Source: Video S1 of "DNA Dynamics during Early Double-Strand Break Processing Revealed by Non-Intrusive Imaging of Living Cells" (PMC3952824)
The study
The authors label short DNA segments in living budding yeast (Saccharomyces cerevisiae) with fluorescent ParB proteins, cut chromosome III at the MAT locus with HO endonuclease, and follow the processing of the DNA next to the break in single cells.

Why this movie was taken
It shows one wild-type haploid cell after galactose was added to induce HO. ParB1-mCherry (red) marks INT1, inserted 76 bp from the HO cut site; ParB2-GFP (green) marks INT2, 3.4 kb from it. Many ParB molecules gathered on one segment form a focus; ParB binds only double-stranded DNA. Left panel: mCherry; centre: GFP; right: merge. Spinning-disk confocal microscopy at 30°C. The first frame is 10 min after galactose addition, with 2 min between frames, so 12 frames run to about 32 min. The caption gives a 2 µm scale bar, but no bar or clock is evident in the frames checked. White arrowheads in the first frame are not explained; they probably mark the foci.

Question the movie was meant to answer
How do the red and green foci behave over time after HO induction, in brightness and position?

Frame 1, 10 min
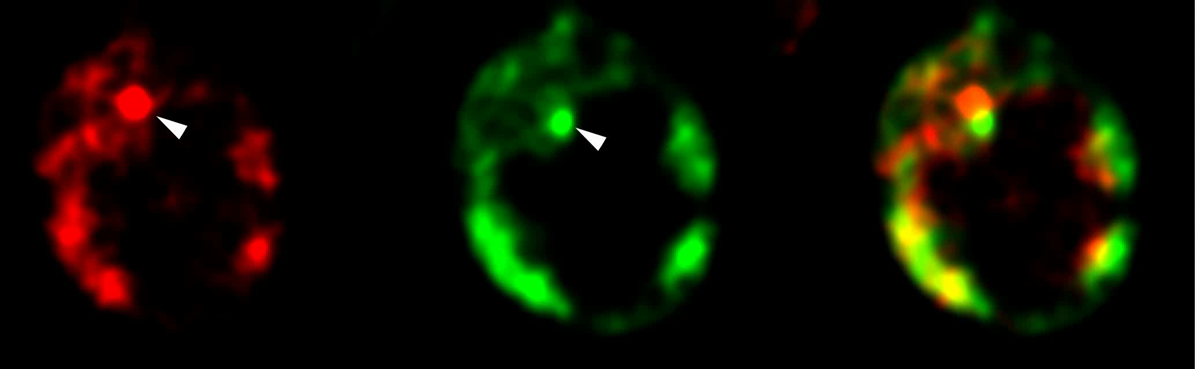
This haploid yeast cell carries two ParB-coated segments beside the MAT locus on chromosome III, and both are still double-stranded enough to hold their protein. ParB1-mCherry forms one compact, bright focus at INT1, 76 bp from the HO site, and ParB2-GFP forms a smaller one at INT2. The foci touch and partly overlap, as expected for loci only 3.4 kb apart on one chromatin fibre. Each appears once, so the locus is either unreplicated or its sister copies are unresolved. The foci place the nucleus in the cytoplasm-rich part of the cell, beside a large dark space that is probably the vacuole. The patchy peripheral signal is not focal DNA labelling; it is probably unbound ParB plus autofluorescence in the compressed cytoplasm.

Galactose has been present for 10 min, so the cell should be making HO. In yeast, after a cut, MRX–Sae2 and then Exo1 or Sgs1–Dna2 degrade the 5′ strands, leaving single-stranded DNA that ParB cannot bind. Resection, at roughly 4 kb per hour, should therefore strip INT1 well before INT2. The intact mCherry focus suggests INT1 has not been substantially resected, but it cannot show whether HO has cut, since cleavage alone leaves INT1 double-stranded.

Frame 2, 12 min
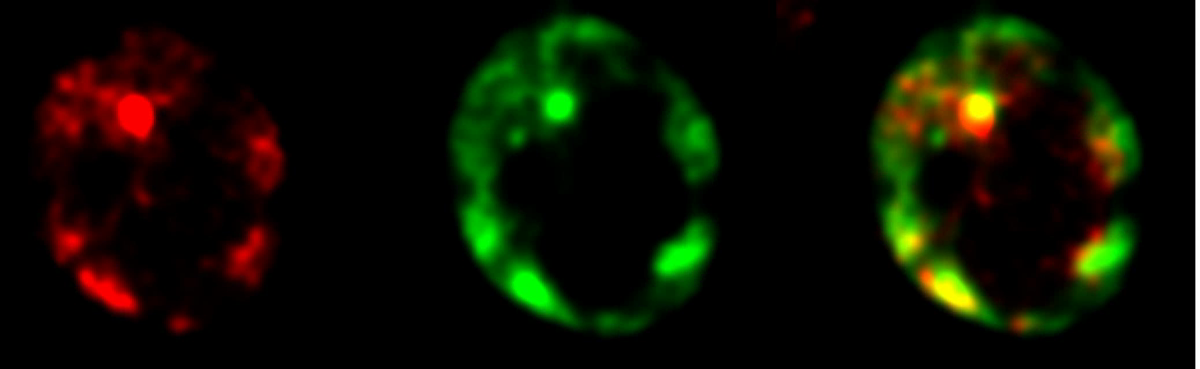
The INT1 and INT2 segments have changed their arrangement while both keep their ParB coats. The ParB2-GFP focus, which lay on the vacuole side of the ParB1-mCherry focus, now overlaps its opposite side, leaving mCherry alone nearer the vacuole. The two loci probably swing around each other because the chromatin fibre between them is flexible and jostled by thermal and ATP-dependent motion, while their linkage keeps them close. Such reorientation needs no break, and focal drift or a delay between channels could contribute to the apparent offset.

INT1 shows no sign of ParB loss: its focus is still compact and bright, if slightly elongated. Most of this segment is therefore probably still double-stranded, although display saturation could hide a modest loss. INT2 is also intact. Cleavage remains undecided. Around the nucleus, the patchy cytoplasmic signal has rearranged and a second dark pocket is clearer, probably another vacuole lobe; neither reports on the break.

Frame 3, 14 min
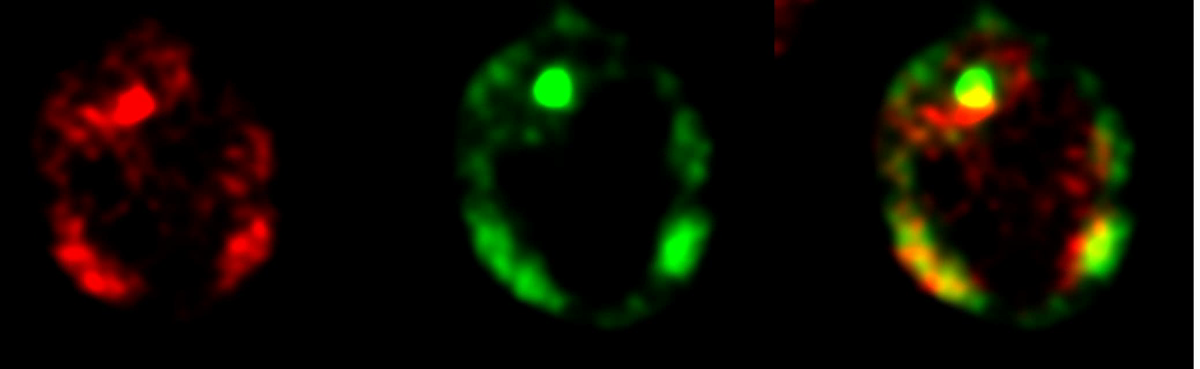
INT2's ParB2-GFP focus roughly doubles in displayed area while INT1 keeps its own ParB coat. Cytoplasmic GFP falls by about a third over the same interval, so a general brightening of the GFP display does not explain the gain. The INT2 locus has more likely come into better focus, though ParB2 loading or spreading onto flanking DNA could do the same; it does not mean more copies of the locus.

INT1 shows no convincing loss. The bright core of its ParB1-mCherry focus is slightly smaller than at 12 min but no smaller than at 10 min, and it looks less round mainly because a cytoplasmic mCherry patch abuts it. Resection starting at the break should strip INT1 before INT2, 3.4 kb away, and this frame gives no clear sign that it has begun; cleavage itself remains undecided. The foci still touch but overlap less, with INT2 again farther from the vacuole, so the chromatin between them keeps flexing without obvious separation.

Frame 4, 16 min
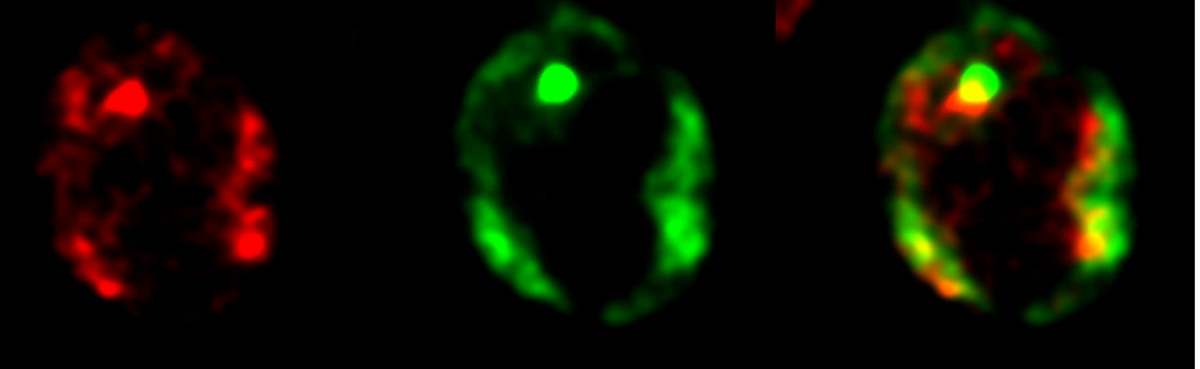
INT1 keeps its ParB coat through this interval. The ParB1-mCherry focus is still bright and about as large as before, and is slightly more compact now that it stands apart from the neighbouring cytoplasmic patch. Display saturation could hide a small loss of ParB1, but nothing shows one. At roughly 4 kb per hour, resection would advance only about 130 nucleotides in 2 min, so even an active resection front might change the focus little between frames. The cell could be uncut, cut but unresected, or in the first stage of resection.

INT2 remains fully coated and keeps its enlarged ParB2-GFP focus, which still overlaps INT1 on the side away from the vacuole. The two loci thus stay close, with no visible separation. The stronger GFP signal in the cytoplasm across the vacuole probably reflects moving cytoplasm or a shift in focal plane, not DNA binding.

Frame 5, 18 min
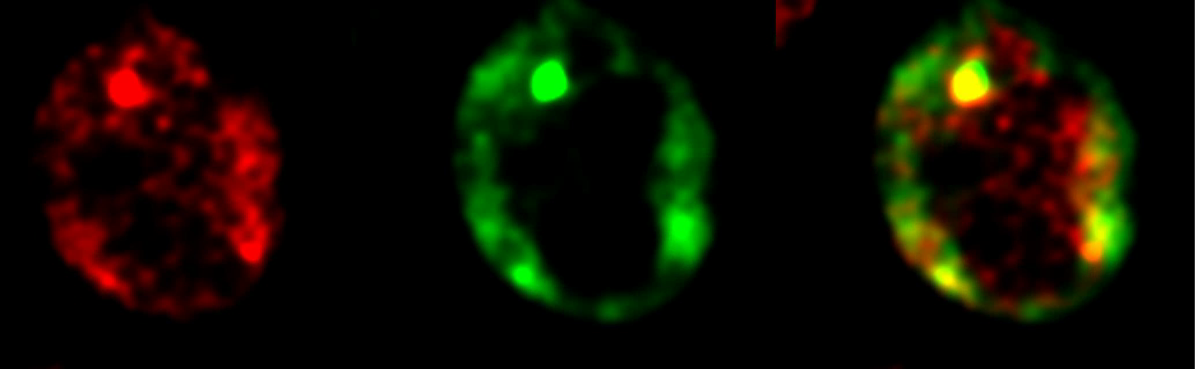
INT1 and INT2 have drawn together while each keeps its ParB coat. The ParB1-mCherry focus has become rounder and now almost completely coincides with the ParB2-GFP focus, whereas at 16 min it projected toward the vacuole. The chromatin between them is probably flexing or has turned so that the loci lie nearly one above the other; true compaction would look the same at this resolution. Their closeness gives no sign that the loci have separated, but does not show whether HO has cut.

INT1 is still mostly double-stranded, with no clear ParB1 loss. Speckled mCherry signal is now stronger throughout the cell, even across the vacuole, where GFP remains dark. Protein released from one nuclear locus could not readily explain that pattern. A display rescaled to a dimmer focus could, so a modest loss at INT1 remains possible but unproven.

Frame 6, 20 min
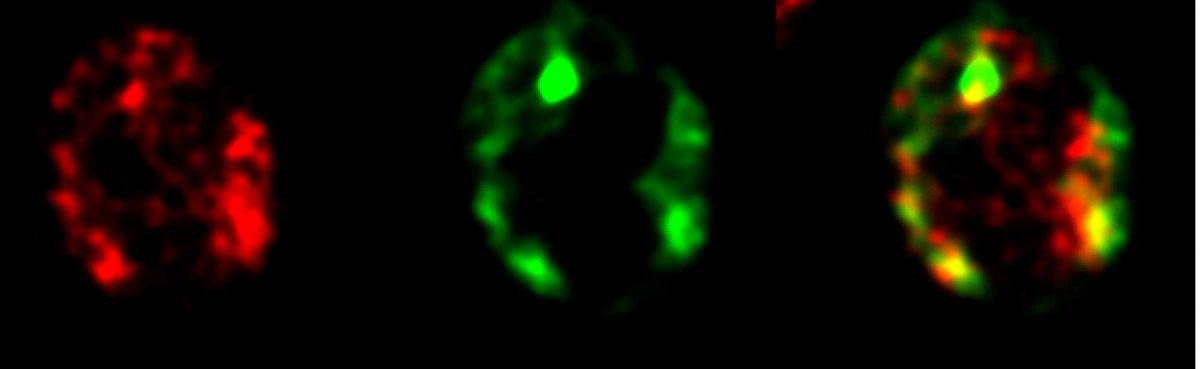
INT1's ParB1-mCherry focus has shrunk abruptly while INT2 keeps its coat. The bright core of the INT1 focus falls to about a fifth of its 18 min area, leaving a small remnant no brighter than the strongest cytoplasmic patches, whereas the ParB2-GFP focus is still intense and slightly larger. Loss at INT1 alone is the order expected if 5′-strand resection has started at a cut 76 bp away, but one frame cannot show that. In the companion movie of an uncut cell, the INT1 focus also dims and recovers between frames, so a ParB cluster or its focal position can fluctuate without a break.

Cytoplasmic mCherry remains visible, arguing against bleaching. The sharp INT2 focus argues against the whole locus leaving the focal plane, though INT1 alone could sit higher or lower. The drop also looks fast for a front moving about 130 nucleotides in 2 min. The remnant still touches INT2 on its vacuole side, so the loci have not visibly separated.

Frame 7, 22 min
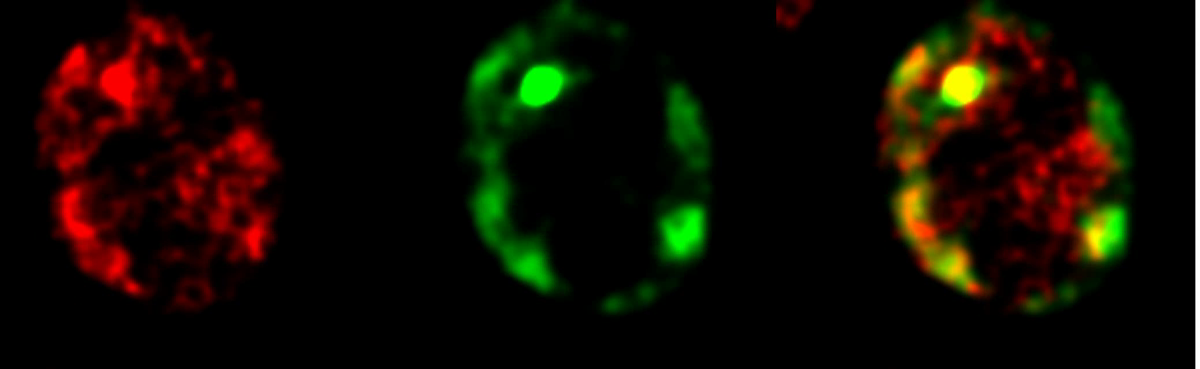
INT1 still carries a ParB coat, so most of this segment is probably still double-stranded. The ParB1-mCherry focus is again larger and brighter than most of the cytoplasmic patches, with a bright core close to its 18 min area, and it coincides almost completely with the ParB2-GFP focus at INT2. The shrinkage at 20 min was therefore transient. Resected DNA would need fill-in synthesis and ParB reloading to recover, which is unlikely within 2 min. INT1 more likely moved briefly out of the mCherry focal plane, or its ParB cluster fluctuated. A modest, lasting loss remains possible against this variable background.

INT2 keeps a compact, bright focus. Both loci have shifted slightly toward the nearby cell edge and remain together, probably through movement of the nucleus or its chromatin. Cytoplasmic mCherry has meanwhile redistributed, becoming less concentrated across the vacuole. Whether HO has cut is still undecided.

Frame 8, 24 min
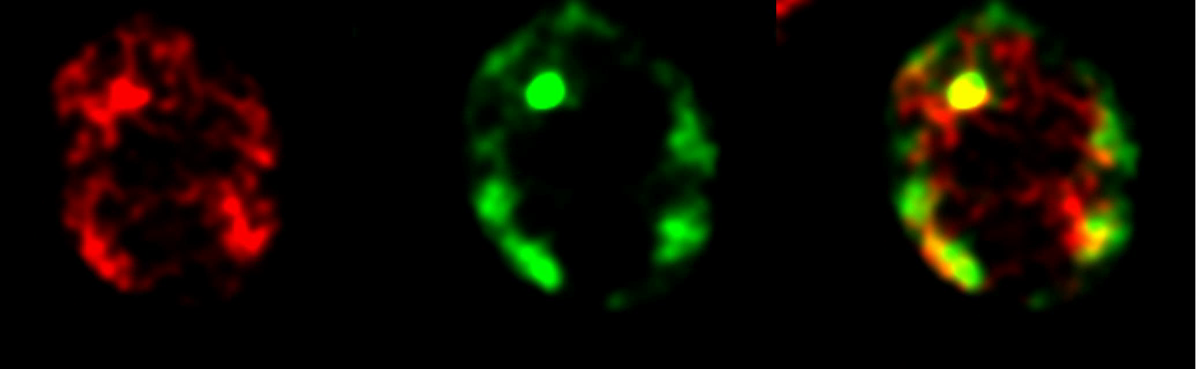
INT1 still holds a ParB coat, and nothing in this interval shows clear resection. The ParB1-mCherry focus persists for a second frame after its near-disappearance at 20 min, which strengthens the view that the earlier dip was not lasting loss of double-stranded DNA. It is now less round and blends into a neighbouring mCherry patch, so its edge, and any modest ParB1 loss, is hard to judge. That irregular shape probably comes from overlapping background rather than from the DNA itself.

INT2 keeps a bright ParB2-GFP focus, slightly smaller and rounder, a change within the usual flicker. The foci still overlap almost completely and have moved together slightly toward the cell interior, as expected for linked loci carried by nuclear or chromatin motion. Cytoplasmic mCherry has withdrawn further from the vacuole toward the rim, probably through cytoplasmic movement or a focal shift. A cut without substantial resection remains possible.

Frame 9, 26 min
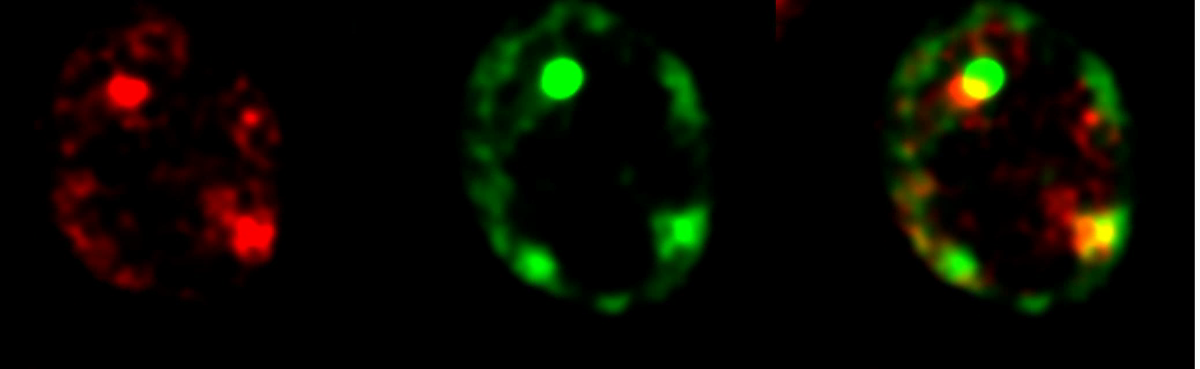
INT1 and INT2 have swung partly apart, and both remain coated with ParB. The ParB1-mCherry focus has hardly moved, while the ParB2-GFP focus has shifted off it toward the cell interior and nearest pole, turning near-complete overlap into partial overlap. Similar offsets appeared at 12 to 16 min, so this is probably flexing or rotation of the linked chromatin, or movement between the two channel exposures, rather than separation caused by a break.

INT1 is again compact and distinct now that the surrounding mCherry haze has weakened, which supports the view that its irregular outline at 24 min came from background. This third frame with a clear focus since 20 min argues against extensive, lasting resection of INT1; HO cleavage itself remains undecided. INT2 is larger and rounder, within its earlier flicker. The bright patch across the vacuole carries both signals and is probably cytoplasmic, not another copy of the locus.

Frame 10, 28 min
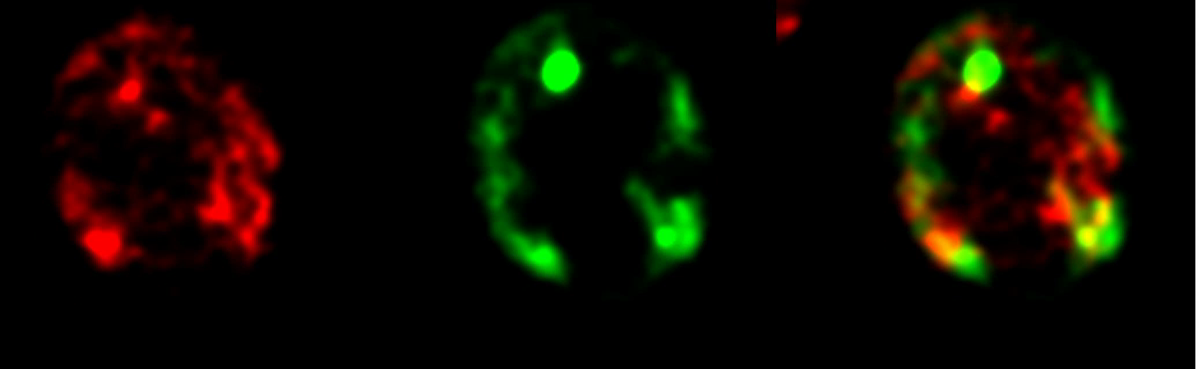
INT1 may again be losing its ParB coat while INT2 keeps its own. The ParB1-mCherry focus has shrunk to a small spot that barely stands out from the cytoplasmic patches, several of which are now larger, whereas the ParB2-GFP focus remains intense and only slightly elongated. This selective loss fits 5′-strand resection spreading from a cut beside INT1 and not yet reaching INT2, 3.4 kb away. However, the 20 min dip looked much the same and reversed within 2 min, so this one must persist before it counts. The stronger cytoplasmic mCherry argues against bleaching, but probably reflects partial display rescaling to a dimmer focus, or a focal shift, rather than protein released from one locus.

The remnant still touches INT2 on its vacuole side, so the loci have not visibly separated. A fainter mCherry spot nearby, toward the vacuole, has no GFP partner and resembles the background speckle; nothing identifies it as a broken-off DNA end.

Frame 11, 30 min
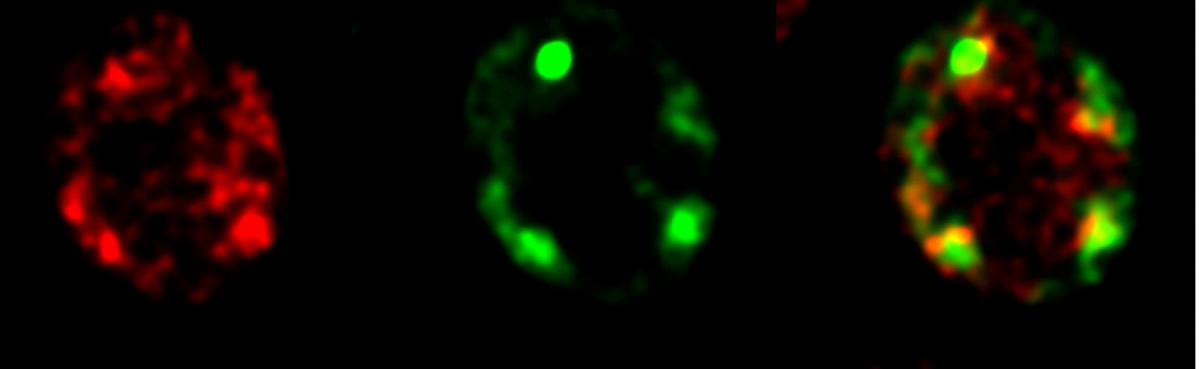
INT1 remains reduced to a small ParB1 remnant, so much of its coat has probably been lost, as expected if 5′-strand resection has entered this segment from a cut 76 bp away. The mCherry remnant is irregular but still distinct, about as large and bright as at 28 min, and resembles the stronger cytoplasmic patches. Unlike the 20 min dip, which reversed within 2 min, the loss has now persisted for a second frame, although it has not clearly deepened. The remaining signal could be ParB1 on part of INT1 that is still double-stranded.

INT2 is still double-stranded, since its ParB2-GFP focus remains intense and is only slightly smaller. At roughly 4 kb per hour, resection would need about 50 min to cover 3.4 kb, so its survival fits a recent start. A focal shift could contribute to the weak INT1 signal, although INT2 is still sharply focused, and the persisting cytoplasmic mCherry argues against bleaching. The remnant now lies at INT2's flank toward the nearby side of the cell, no farther away than at 28 min, so the loci show no sign of separating.

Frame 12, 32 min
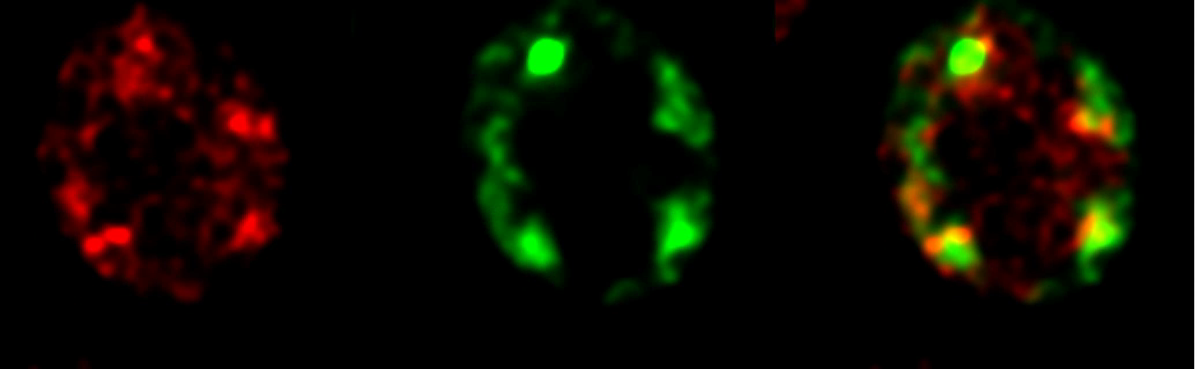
INT1 has now probably lost nearly all its ParB coat while INT2 keeps its own, the order expected if 5′-strand resection has entered INT1 from the nearby cut. The ParB1-mCherry remnant that flanked INT2 at 30 min is gone, leaving dim haze and a smaller spot touching INT2 on the side nearer the cell edge. That spot could be residual ParB1 that has swung around INT2, as the loci did earlier, but it resembles the cytoplasmic speckle. In the companion movie of an uncut cell, the INT1 focus flickers and dims yet still stands out from the cytoplasm at 43 min, which makes ordinary fluctuation a weaker explanation here.

INT2 is still double-stranded: its ParB2-GFP focus is intense and about the same size. INT1 has been reduced since 28 min with cytoplasmic mCherry still present, so bleaching alone is unlikely, though a focal shift is not excluded. The movie ends before resection reaches INT2, and shows no clear separation of the loci while both were visible.

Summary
This haploid yeast cell carries two ParB-coated segments beside the HO site on chromosome III, and ParB binds only double-stranded DNA. In yeast, nucleases degrade the 5′ strands from a break at about 4 kb per hour (PMC2869328), so INT1, 76 bp away, should lose its coat before INT2, 3.4 kb away. From 10 to 18 min both segments kept their coats, while the foci touched or overlapped and changed orientation, probably through chromatin or nuclear motion. At 20 min the ParB1-mCherry focus shrank to a remnant, but it was back at 22 min, too quickly for resection followed by repair. It was still distinct at 26 min, fell to a small remnant at 28 and 30 min, and had no clear focus at 32 min. ParB2-GFP stayed bright throughout. Resection therefore probably entered INT1 around 26 to 32 min and had not removed INT2 by the end. This timing is plausible: in other donor-deleted yeast, HO cut nearly all MAT loci within 20 min of galactose addition, when RPA was already bound near the cut (PMC314472). The cut itself is never seen directly.

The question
The movie answers this partly. For brightness, INT1's mCherry focus fluctuates and is then lost: its bright core is large from 10 to 18 min and from 22 to 26 min, about a quarter of its 26 min area at 28 and 30 min, and absent as a distinct focus at 32 min. INT2's GFP focus persists in every frame and is about twice as large from 14 min on as at 10 to 12 min. Cytoplasmic mCherry persists, which argues against simple bleaching, and in an uncut companion cell the INT1 focus flickers and dims but still stands out at 43 min. For position, the foci remain adjacent or overlapping. Their centres are never farther apart than about 8% of the cell's length, and the offset at 28 to 30 min is close to that at 10 min, so there is no progressive separation; at 32 min INT2 has no certain partner to compare with. Confidence in the loss is limited by the 20 min dip, the short period after 28 min, display saturation, and a single cell.

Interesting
First, INT1's focus nearly disappeared at 20 min and recovered by 22 min. Purified bacterial ParB exchanges quickly on DNA (PMC6433461), so the cluster may partly disperse and reform, or the locus may have left focus. The uncut cell flickers too, so no break is needed. Confidence in a biological cause is low. Full z-stacks in uncut cells, with ParB1 photobleaching recovery, would test this.

Second, INT2's focus roughly doubled in area between 12 and 14 min and stayed larger, although cytoplasmic GFP fell. More ParB2 may have loaded or spread along the DNA, perhaps as chromatin near the break changed; focus or display saturation is equally plausible. Confidence is low. Unsaturated integrated intensity in cells with and without a cuttable HO site would distinguish these.

Third, INT1's final loss looks stepwise: a sharp drop between 26 and 28 min, a remnant of steady size to 30 min, then no clear focus. A steady front would move only about 130 nucleotides per frame, so degrading a few ParB loading sites may release many spread molecules at once. Focal fluctuation could give the same steps, so confidence is low. Faster z-stacks of many cells, with ParB loading sites placed near or far from the cut, would test it.

